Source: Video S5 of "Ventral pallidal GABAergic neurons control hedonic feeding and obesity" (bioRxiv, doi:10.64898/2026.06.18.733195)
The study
The authors use optogenetics, calcium recordings and cell ablation in mice to ask what part GABAergic neurons of the ventral pallidum, a deep forebrain region, play in eating palatable food and in eating driven by caloric need.

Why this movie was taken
It is an example of the one-photon endoscopic recordings. Vgat-IRES-Cre mice express the Cre-dependent calcium sensor jGCaMP7s (brighter when calcium rises) in these neurons. They are imaged through a 0.5 mm GRIN lens coupled to an imaging fibre bundle. In these experiments head-fixed mice, not food or water restricted, freely licked a spout for a chocolate-flavoured liquid. Single grey-scale panel with a round field of view. Recordings were made at 20 Hz and downsampled to 10 Hz for analysis; the frame interval and processing of this clip are not stated. No clock, scale bar or lick marker is visible in the supplied first and last frames, so when the mouse licked is unknown.

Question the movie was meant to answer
What does the calcium signal of individual neurons do over time in a mouse free to lick, and how does it compare between cells?

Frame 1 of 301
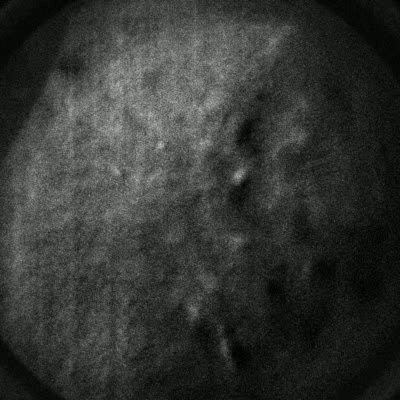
The ventral pallidum is a main output station of the ventral basal ganglia: its neurons receive inhibition from the nucleus accumbens, along with excitatory input, for instance from the amygdala and subthalamic nucleus (PMC10348443). Its GABAergic cells, which in other work often fire spontaneously at substantial rates, project to targets including the lateral hypothalamus, ventral tegmental area and lateral habenula (PMC5829073), and so can bias reward seeking and eating. When such a cell spikes, calcium enters through voltage-gated channels and binds jGCaMP7s, which brightens quickly and fades more slowly, so the sensor reports bursts or rate changes better than steady firing. The recording asks whether these cells rise together or separately while a mouse that has not been food-restricted is free to lick a palatable liquid.

At the start, few neurons stand out. One compact, probable soma beside dark patches near the centre is brightest, with a few fainter ones around it, so these may hold more calcium or simply more sensor, or lie nearer the focal plane. The diffuse glow probably sums neuropil and out-of-focus cells, which one-photon imaging cannot reject. The dark patches may be vessels or fibre bundles, but the darkest lie below the level outside the lens, so a background image may have been subtracted and they could be cells dimmer than, or displaced from, that reference. Dim neurons need not be silent, since steady firing can look like baseline, and one frame cannot show whether the mouse is licking.

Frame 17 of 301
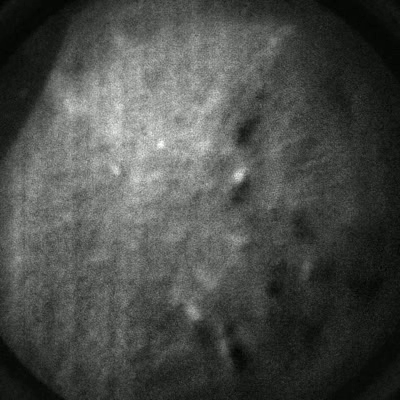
The ventral pallidal GABAergic population appears to share a fluctuating calcium signal, with at least one cell departing from it. The diffuse jGCaMP7s glow rises by frame 4, sinks to a low near frame 12, then climbs again by frame 17. The first rise is strongest on one side of the upper field; the second spreads further through the centre, so a uniform change in excitation light would not fully explain it. Pooled neuropil and out-of-focus cells with partly synchronous input are a plausible source, but blood flow, tissue movement or fibre coupling could contribute.

The small, probable soma left of the brightest cell stands out more at frame 12, while the glow and that brightest cell dim, and stays prominent at frame 17. This suggests calcium of its own, perhaps from a burst or raised firing rate, although a slight focus shift could also sharpen it. The brightest cell largely follows the background, so its recovery is weaker evidence for its own spiking. Without lick times, neither pattern can be tied to consumption.

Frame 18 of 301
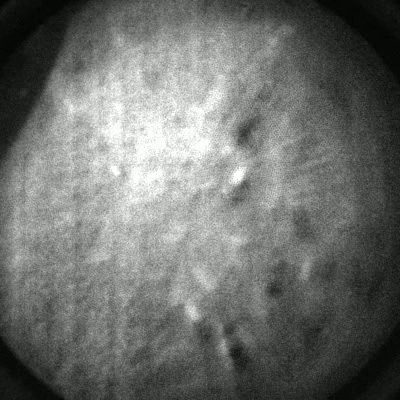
The ventral pallidal GABAergic population probably undergoes a broad, abrupt calcium rise, with many cells and their processes active together. In a single frame step the diffuse jGCaMP7s glow jumps by about half, well beyond its earlier swings. It climbs most through the upper and central tissue and less toward the lower edge, so a uniform light change alone does not easily explain it. Shared excitatory drive or release from accumbens inhibition could produce such synchrony, but neither is measured here.

The brightest soma also gains signal, but no more than the tissue around it, so its rise can be haze from neuropil and out-of-focus cells and is not evidence of its own burst. The neighbouring dark patches lighten in the same way while the tissue's texture stays in place, so movement explains little of this step. The small soma that stood out earlier is lost within the near-saturated glow, so its calcium cannot be judged.

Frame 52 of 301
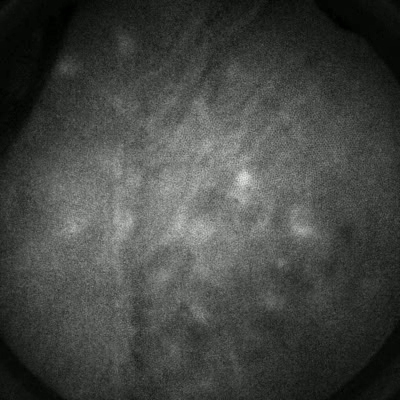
The shared calcium signal of the ventral pallidal GABAergic neurons peaks at frame 19, subsides, and then rises again several times as individual cells emerge. The diffuse jGCaMP7s glow falls to about half by frame 26. Within the next two frames a cell on the right brightens about fourfold and a central cell or cluster and the lower soma also gain contrast, consistent with bursts in a few neurons above a modest common rise. Broad rises follow near frames 39, 44 and 48, the last as large as the jump at frame 18. The central cell stands out most near frame 42, later than the right-hand one, and a lower-right soma emerges only from frame 44, so each cell probably combines its excitatory and inhibitory inputs differently.

A soma at the upper left edge and a long, straight process, probably its dendrite or axon, are clear from about frame 25 to 38. The process then fades before the soma, perhaps because thin processes clear calcium faster, though a faint neurite also drops below detection sooner. By frame 52 most cells have dimmed again.

The central and lower dark patches give way to bright cells at much the same places, and the texture of the field changes near frames 38, 43 and 52. A focus shift therefore probably contributes, but the patches may also have been cells dimmer than a subtracted background.

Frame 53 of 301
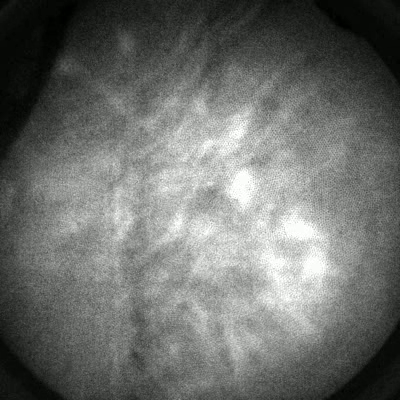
Another abrupt calcium rise recruits the ventral pallidal GABAergic population, this time strongest in a cluster of cells on the right. In one frame step the jGCaMP7s signal surges in the right-hand cell seen earlier and in probable somata just below it, one of which lay in nearly dark tissue at frame 52. The central cell and an elongated structure above it also brighten strongly, while the two upper-left somata barely change. The jump at frame 18 favoured upper and central tissue, so successive events probably engage overlapping but different sets of cells, as would happen if a shared input reached neurons with unequal strength.

The central dark patch, the dark band to its left and the upper-left somata largely keep their positions, so a focus shift explains little here. Bursts of spikes are the likelier source, although the haze around the cluster mixes neighbouring cells and neuropil. Saturated cells cannot be ranked by calcium, and a licking trigger remains a guess.

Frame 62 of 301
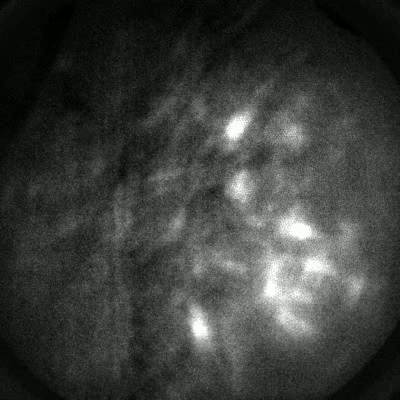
The ventral pallidal GABAergic neurons reach the peak of the shared calcium rise and then recover at different rates. Frame 53 caught only its onset: by frame 55 jGCaMP7s saturates the centre and right, and the glow is already receding at frame 56. The dark patches largely keep their places, so changing calcium explains this better than a focus shift.

As the haze clears, the right-hand cluster resolves into several probable somata and processes. The elongated structure above the central cell now looks like a soma, and it stays bright while the central cell dims. A lower soma, barely distinct at frame 53, also remains bright, so it was probably recruited during the surge. These cells may have fired longer or loaded more calcium, although clipping hides their peaks and sensor levels may differ. The diffuse signal falls sooner, perhaps because fine processes clear calcium quickly or because most contributing cells fired only briefly.

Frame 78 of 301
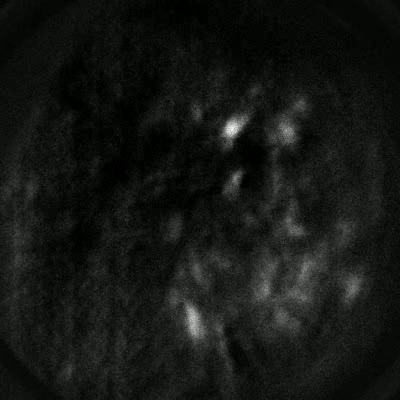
The ventral pallidal GABAergic neurons return toward low calcium, but some cells hold their signal much longer than others. The right-hand cell and the cluster below it, among the brightest at frame 62, fade into weak outlines, whereas the soma above the central cell and the lower soma still stand out. A further soma to the right of the upper one joins them, brightening sharply at frame 66. Longer firing or slower calcium clearance could explain the persistence, as could higher resting sensor.

The decline is interrupted near frame 67 by a brief jGCaMP7s brightening across nearly the whole field, including tissue with few distinct cells. By frame 70 the right-hand cell is dimmer than before this rise. A synchronous burst followed by renewed inhibition is possible, but this sensor decays slowly, and unless the clip is time-compressed so fast an undershoot suggests that movement or background light contributes. The cells do shift together at frame 66, just as the rise begins, and the central cell narrows as a dark patch reappears beside it, so some losses and the new soma's appearance may be a change of focus. The two somata that were already bright and stay so are the firmer evidence for differences between cells.

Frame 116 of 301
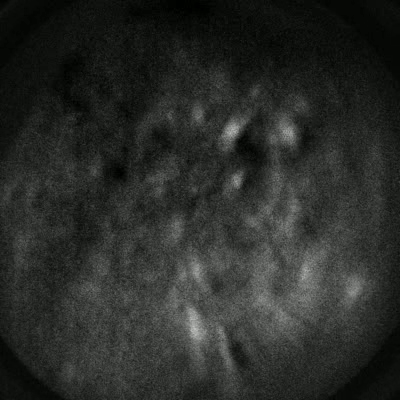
The ventral pallidal GABAergic neurons pass through a very quiet period with local transients, then a series of brief shared rises. The background is near its floor from frame 83 to 101, apart from a small rise at frame 95. A probable soma in the lower-right cluster brightens near frame 87 with no matching change in the field, and again to a higher peak at frame 97, two frames after the background has turned down, so bursts of its own are likely. Neighbouring cells and the lower soma also gain some signal near frame 96, so part of the drive may be shared.

The diffuse jGCaMP7s glow then rises in pulses near frames 104, 109 and 116, falling back by roughly a third to a half between them, and reaches tissue with few distinct cells. Repeated synchronous activity in neuropil and out-of-focus cells could produce this, but so could background light or blood-volume changes. The soma above the central cell and the lower soma brighten with the pulses, and the upper one still ends dimmer than at frame 78, so its prolonged signal was probably a slowly recovering calcium rise rather than only high resting sensor. At the low point much of the tissue is darker than the area outside the lens, so a background has probably been subtracted, and a dark cell is not necessarily a silent one.

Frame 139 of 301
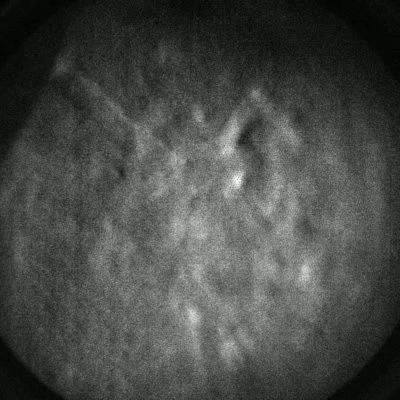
The ventral pallidal GABAergic neurons diverge against a fluctuating shared signal, but a shift of focus probably accounts for part of that divergence. The jGCaMP7s glow drops by frame 119, climbs in steps to its highest point of the interval at frame 130, sinks gradually to frame 138, and then jumps by half in one frame at 139, without regaining the earlier peak. The compact soma just below the central dark patch stands out more near frames 130 and 139 but dims in between. This could be repeated calcium entry shared with its neighbours, or haze added to its own signal.

The cell right of that patch and the one near the lower-right edge slowly lose their compact outlines, the latter from about frame 127. Meanwhile the upper-left soma and its straight process reappear, the dark strip beside the lower process fills in, and the central patch changes shape. Such coordinated exchange fits tissue motion better than firing alone. Focus therefore becomes a stronger explanation for the process's earlier fading than fast calcium clearance.

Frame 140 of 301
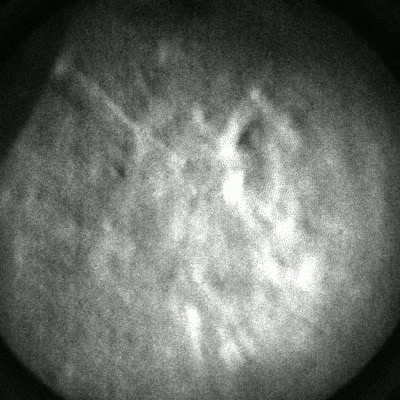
Another abrupt calcium rise recruits the ventral pallidal GABAergic neurons, again strongest in the centre and right. It continues the jump of the frame before: within one more step jGCaMP7s saturates the compact soma below the central dark patch and a cell in the lower right. Probable somata between them, barely distinct at frame 139, also emerge. The lower soma and its attached process brighten together, as does an oblique process nearby, consistent with spikes admitting calcium into both cell bodies and neurites.

The left tissue and the upper-left soma with its straight process gain much less. This resembles the frame 53 surge, so a partly overlapping set of cells may repeatedly receive the strongest shared drive, although focus changes make cell matching tentative. The dark patches and straight process keep their positions, so synchronous firing explains this step better than motion. Clipping and haze still prevent ranking the brightest cells, and the trigger remains unknown.

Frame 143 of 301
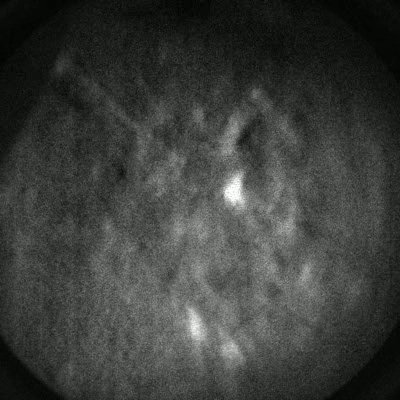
The ventral pallidal GABAergic population leaves this shared calcium rise almost at once, while a few cells keep a high signal. Frame 140 was its peak: the jGCaMP7s glow starts to recede by frame 141 and falls steeply to frame 143, to about half. The saturated lower-right cell and its neighbours fade with it. The soma below the central dark patch stays near saturation through frame 142 and is still bright, and the lower soma and a smaller one beside it also persist. These cells may have fired longer or started with more calcium, although clipping hides when the central soma began to decline.

Landmarks hold their positions, so focus explains little. Yet the left tissue, which gained little at frame 140, also dims strongly. Unless the clip is time-compressed, this broad fall is also fast for such a slow sensor, so background light or blood-volume changes probably add to falling calcium, making the haze a poor measure of spiking.

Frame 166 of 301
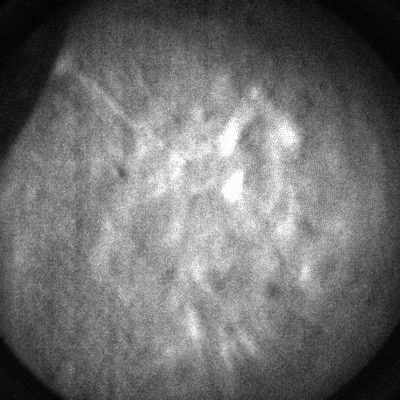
The ventral pallidal GABAergic neurons sink to their lowest shared calcium signal of this interval, then enter a new surge with a different balance of active cells. The soma below the central dark patch remains the brightest throughout the decline, far outlasting the haze. The decline is broken near frame 151 by a brief rise across the field. The lower soma joins it strongly and stays distinct at frame 155 as the field recedes, before fading by frame 162, suggesting some calcium entry of its own.

Within the next four frames jGCaMP7s surges almost everywhere. The soma left of the central dark patch saturates and a probable cell to its right emerges, so bursts in both are likely. The soma below the patch brightens with them. The lower soma is slightly dimmer than at frame 143 despite the added haze, so it probably joins this event weakly, if at all.

The left tissue now brightens strongly too, weakening my idea that one set of cells repeatedly receives the strongest drive. The straight process and dark patches hold position, so motion explains little, but background light or blood-volume changes may swell the diffuse rise.

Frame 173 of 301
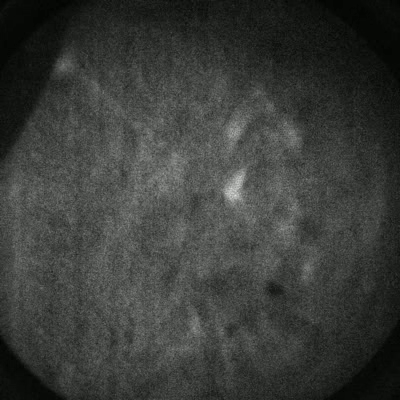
The ventral pallidal GABAergic population leaves this shared surge in two steps, with one neuron keeping most of its contrast. The diffuse jGCaMP7s glow peaks at frame 167, falls to frame 169, partly recovers by 171, then sinks below its first low by 173. The soma left of the central dark patch and the cell to its right lose saturation early and end faint, so their bursts were probably brief. The soma below the patch is still the brightest, consistent with longer firing or more loaded calcium, though higher resting sensor could contribute.

A lower-right cell and the lower soma brighten again at frame 171. A second, weaker volley of shared input could do this, but the haze rises with them. Such rapid rise and fall across the field again suggests background light or blood-volume changes, unless the clip is time-compressed. The straight process fades while its soma persists and a small dark spot nearby disappears, so a slight focus shift may also contribute.

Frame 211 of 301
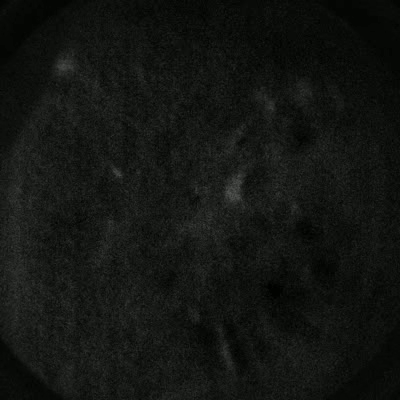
The ventral pallidal GABAergic population sinks irregularly into another trough, as expected if firing falls across many cells. The jGCaMP7s glow drifts down to frame 181, rebounds briefly across the field at frame 183, drops by 192, recovers in part between frames 196 and 200, and is lowest near 204, about as low as the trough near frame 100 but for fewer frames. It rises once more at frame 208 before ending low. Stronger accumbens inhibition or weaker excitatory drive could produce the trough, but tissue with few distinct cells darkens too, so light or blood-volume changes may add. The rebounds argue against bleaching alone.

The soma below the central dark patch brightens with the rise at frame 183 and then loses most of its signal, so its brightness at frame 173 probably reflected calcium more than high resting sensor. It gains contrast sharply at frame 208 and remains distinct at 211, while the elongated cell above it fades, a divergence that uniform light cannot explain. Separate inputs are possible, but both outlines change. The upper-left soma also outlasts its straight process again, and a small bright spot to the left, perhaps a neurite, emerges from frame 198, so a focus shift probably contributes.

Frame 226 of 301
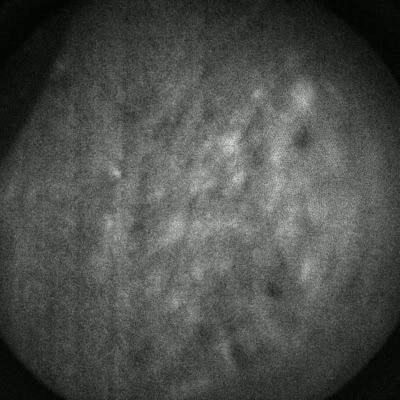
The ventral pallidal GABAergic population climbs out of its trough, first through a few cells and then in a broad surge. The jGCaMP7s background rises slowly from about frame 214. By frame 221 a probable soma on the right and another above the central soma emerge, and an upper-right cell follows at frame 223. These may respond earliest to returning excitation or easing inhibition. Within the next three frames the signal more than doubles across the field, and many probable somata appear in the centre and right. Here the haze gains more than any single cell and no soma clearly saturates, so weak firing in many cells and neuropil, or added background light, fits better than strong bursts in a few.

Before the surge, the central soma narrows and its bright part moves upward, while the upper-left soma fades as the background rises. Tissue motion or a focus shift is therefore likely, which weakens separate inputs as the explanation for the divergence at frame 211 and makes the early emergences tentative.

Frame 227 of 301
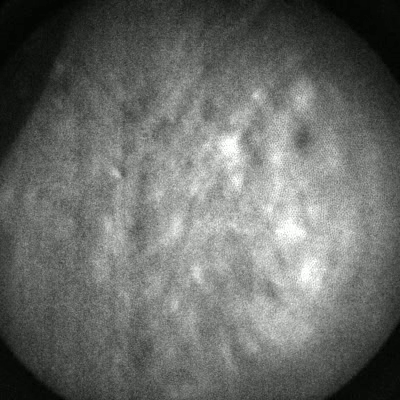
The calcium surge in the ventral pallidal GABAergic neurons is still building, and it now includes strong rises in a few cells. In one frame step, jGCaMP7s brightens to near saturation in the central soma and in two probable somata on the lower right, one of which was barely distinct at frame 226. Bursts adding calcium to each cell would explain this, so my reading of mainly weak, widespread firing described only the onset.

The upper-right cell, among the early risers, gains little and loses contrast, and the left tissue brightens less than the right. This unequal recruitment resembles the surges at frames 53 and 140 more than the one at frame 166, and fits shared drive of unequal strength, though its source is unmeasured.

A broad, soft-edged glow also appears below the two bright somata, probably from out-of-focus cells or neuropil. The lower dark spots fill in while the upper-right one stays put, so haze explains this at least as well as motion.

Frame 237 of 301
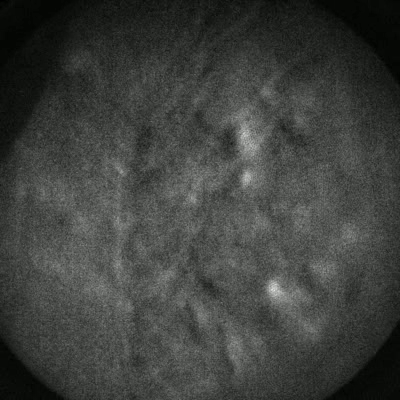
The ventral pallidal GABAergic neurons leave this surge unevenly, and one cell apparently fires late. The jGCaMP7s glow peaks at frame 228, when the right-hand somata and a soft patch at their lower edge are brightest together, and recedes by frame 230. The two right-hand somata fade by frame 232 even though the background recovers almost fully at frame 231, so their calcium probably fell after brief bursts.

Below them, a soft glow at frame 234 gives way to a compact, saturated soma at frame 235, with little matching rise in the haze. A burst of its own fits best. It dims by frame 237 but remains the brightest cell as the background collapses.

The central soma and the compact one below it also outlast the haze, perhaps through longer firing. However, the tissue shifts slightly at frame 235, dark patches sharpen beside these cells and the upper-left soma reappears, so a focus change probably contributes, including to the late cell's sharpness. The near-uniform darkening between frames 235 and 237 again suggests that light or blood-volume changes add to falling calcium.

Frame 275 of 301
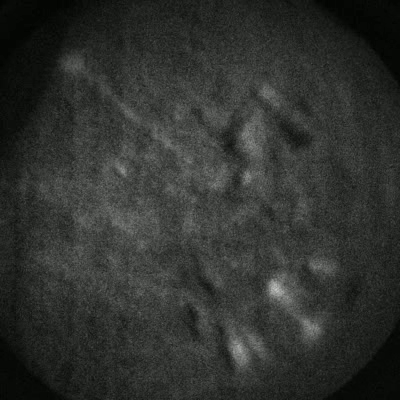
The ventral pallidal GABAergic neurons pass through a period of low, fluctuating shared calcium, which ends with an abrupt rise centred on the lower-right cells. The diffuse jGCaMP7s glow collapses by frame 243, rises near frame 247 and again near 255, and is low from about frame 262 to 272. The late-firing cell dims with the first fall, brightens partly again near frames 245 to 247 with its neighbours, and is lost in dark tissue by frame 256. At frame 273 the whole field brightens by more than half in one step, and the lower-right soma rises far more, saturating locally by frame 274 before easing. Two neighbours and a thin link, perhaps a neurite, brighten with it, as do two structures at the site of the lower process. The soma left of those, bright in earlier surges, stays dark. These cells probably receive the strongest part of a shared excitatory input or release from inhibition.

The tissue shifts as this rise begins, but the dark patches near the centre look much alike at frames 262 and 275, and the cluster is bright only in the latter, so calcium entry fits better than refocusing. Earlier, a soft soma on the left appears from about frame 240 and vanishes as the texture of the field changes abruptly at frame 252 and after, so either a transient or motion could explain it.

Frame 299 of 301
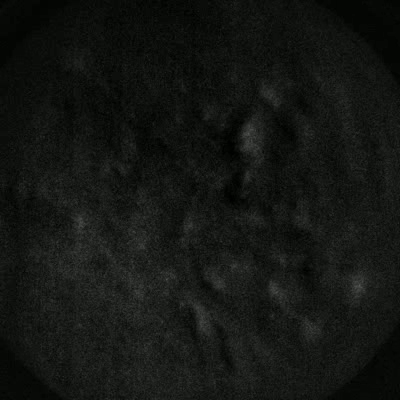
The ventral pallidal GABAergic population falls to very low shared calcium, enters a surge confined largely to the right, and then quietens as one cell stands out. The jGCaMP7s signal collapses by frame 279 and is nearly gone from frame 280 to 283, even in tissue without distinct cells. So fast and uniform a loss implies that a change in light or blood volume adds to reduced firing. The lower-right cells dim with it, so part of their earlier brightness was probably shared signal.

Between frames 283 and 286 the right and lower-right cells surge far more than the left, resembling the surges at frames 53 and 140, so a group there may repeatedly receive stronger drive. The field as a whole stays much dimmer than in those events. The lower soma, a dark patch at frame 275, lights up again, so it is probably recruited. However, the right-hand somata look broader, the upper-left cell's straight process fades and the cells around the centre are bright where the opening frames were dark, so a displacement of the tissue also contributes.

By frame 299 a compact soma near the right edge stands out where frame 275 showed a dark spot. Its contrast has grown since about frame 288 while the haze falls, which suggests calcium entry of its own. A soma lay bright at that place between about frames 56 and 130, so this is probably the same cell, active again or back in focus.

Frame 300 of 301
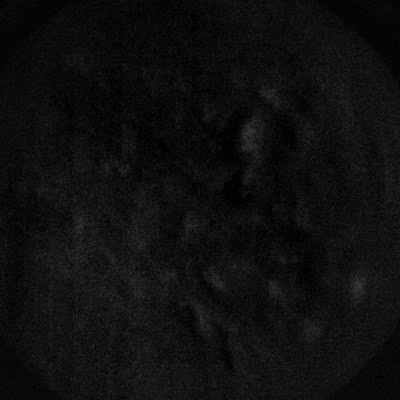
The ventral pallidal GABAergic neurons show no clear new activity in this single step, as the shared jGCaMP7s signal falls further. Somata and the haze between them dim together. The central soma, the lower soma with its process, and the lower-right cells all stay recognisable in the same places, so motion explains little. A fall in firing could contribute, but calcium clearance and sensor decay would rarely dim active cells and cell-poor tissue so evenly within one frame. A change in light, blood volume or background processing probably adds to it, as in the collapse near frame 283.

The soma near the right edge dims too, yet remains among the most distinct cells. This fits calcium lingering from its own burst and makes a momentary flicker less likely, but it does not rule out a lasting focus shift. The low signal therefore cannot be read as population silence, and steady firing could be hidden within it.

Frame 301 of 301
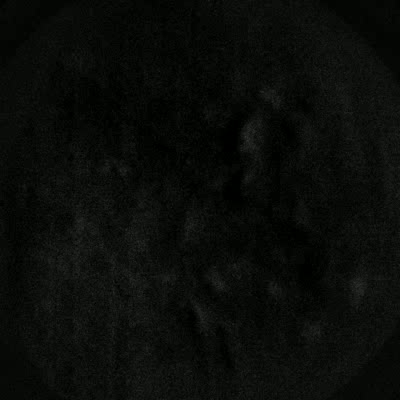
The ventral pallidal GABAergic neurons end the clip still sinking in their shared calcium signal, with no new transient in any cell. The jGCaMP7s glow dims further by a similar small amount in the left tissue, the centre and the right. The loss does not follow the right-sided pattern of the last surge, so it gives no sign of lingering calcium clearing there in particular, and a change in light or blood volume, or background subtraction, probably still contributes. The central soma, the lower soma and the lower-right cells dim but stay in place, so motion explains little. The soma near the right edge also remains distinct, as expected if calcium from its own burst is clearing slowly, though higher resting sensor or a lasting focus shift would look similar.

Across the clip, these neurons share abrupt, repeated rises of very different size, yet differ in recruitment and recovery. Without lick times, neither feature can be assigned to consumption.

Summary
Ventral pallidal GABAergic neurons integrate inhibition from the nucleus accumbens with excitatory input and project to regions that shape reward seeking and eating. Spiking admits calcium, which brightens jGCaMP7s and fades more slowly than it rises. The frame interval is unstated, so times are frame numbers.

The population began with a diffuse signal and few distinct cells, then underwent many broad rises. The six largest peaked near frames 19, 48, 54–55, 140, 167 and 228–231, with smaller ones between, for example near frames 39, 67, 104–116, 130, 151, 255, 274 and 286. Several favoured central and right-hand cells, while the one at frame 167 also strongly involved the left. Recovery was uneven: two somata stayed bright long after frame 62, and the soma below the central dark patch from frame 143 to about 160. Some cells probably fired apart from the population, near frames 87, 97 and 235. The shared signal fell to similar deep troughs near frames 100, 204 and 283 and was very low at the end. In the troughs much of the tissue is darker than the area outside the lens, so a background has probably been subtracted. Dark patches may then be cells below or displaced from that reference rather than vessels. Focus shifts and changes in light or blood volume probably contributed to many of these changes.

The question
The movie answers this partly. Individual neurons show repeated, transient calcium rises over a fluctuating shared signal, and the cells are similar in broad timing but differ in recruitment and recovery. Frames 53, 140 and 227 show many cells rising together but unequally. Frames 62–78 and 143–160 show a few somata outlasting their neighbours, and frames 86–99 and 234–237 show local transients with little matching rise in the haze. One-photon haze, saturation and focus shifts prevent firm cell matching or ranking of amplitudes. In other work, the pooled calcium signal of these neurons rises around the start of licking bouts in food-restricted mice (PMC11102457). This clip cannot show whether any rise or fall accompanies licking, because no lick times are available.

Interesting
1. Surges recruit changing sets of cells. The lower soma was bright after the surges at frames 54–55 and 140, weak at 166 and 227, dark at 274 and bright again at 286. Shared input may reach shifting ensembles. Confidence is moderate, because focus also changed. Motion-corrected two-photon imaging with a static reference fluorophore could test this.

2. Some somata keep their signal longer than others (frames 62–78, 143–160). They may fire longer, clear calcium more slowly or have more sensor. Confidence is moderate that decay differs and low about the cause. Electrical recording with imaging, and comparison of decay after matched optogenetic bursts, would separate these.

3. Lower-right cells brightened locally at frames 87, 97 and 235, and far more than the rest of the field at 273–274, suggesting a subgroup with its own or stronger input. Confidence is low, since cell identity across these events is uncertain, the tissue shifted near frames 235 and 273, and these cells also join broad surges. Background-subtracted traces could test whether their correlations persist, and tracing their inputs and projection targets, with accumbens terminals silenced, could test what drives them.

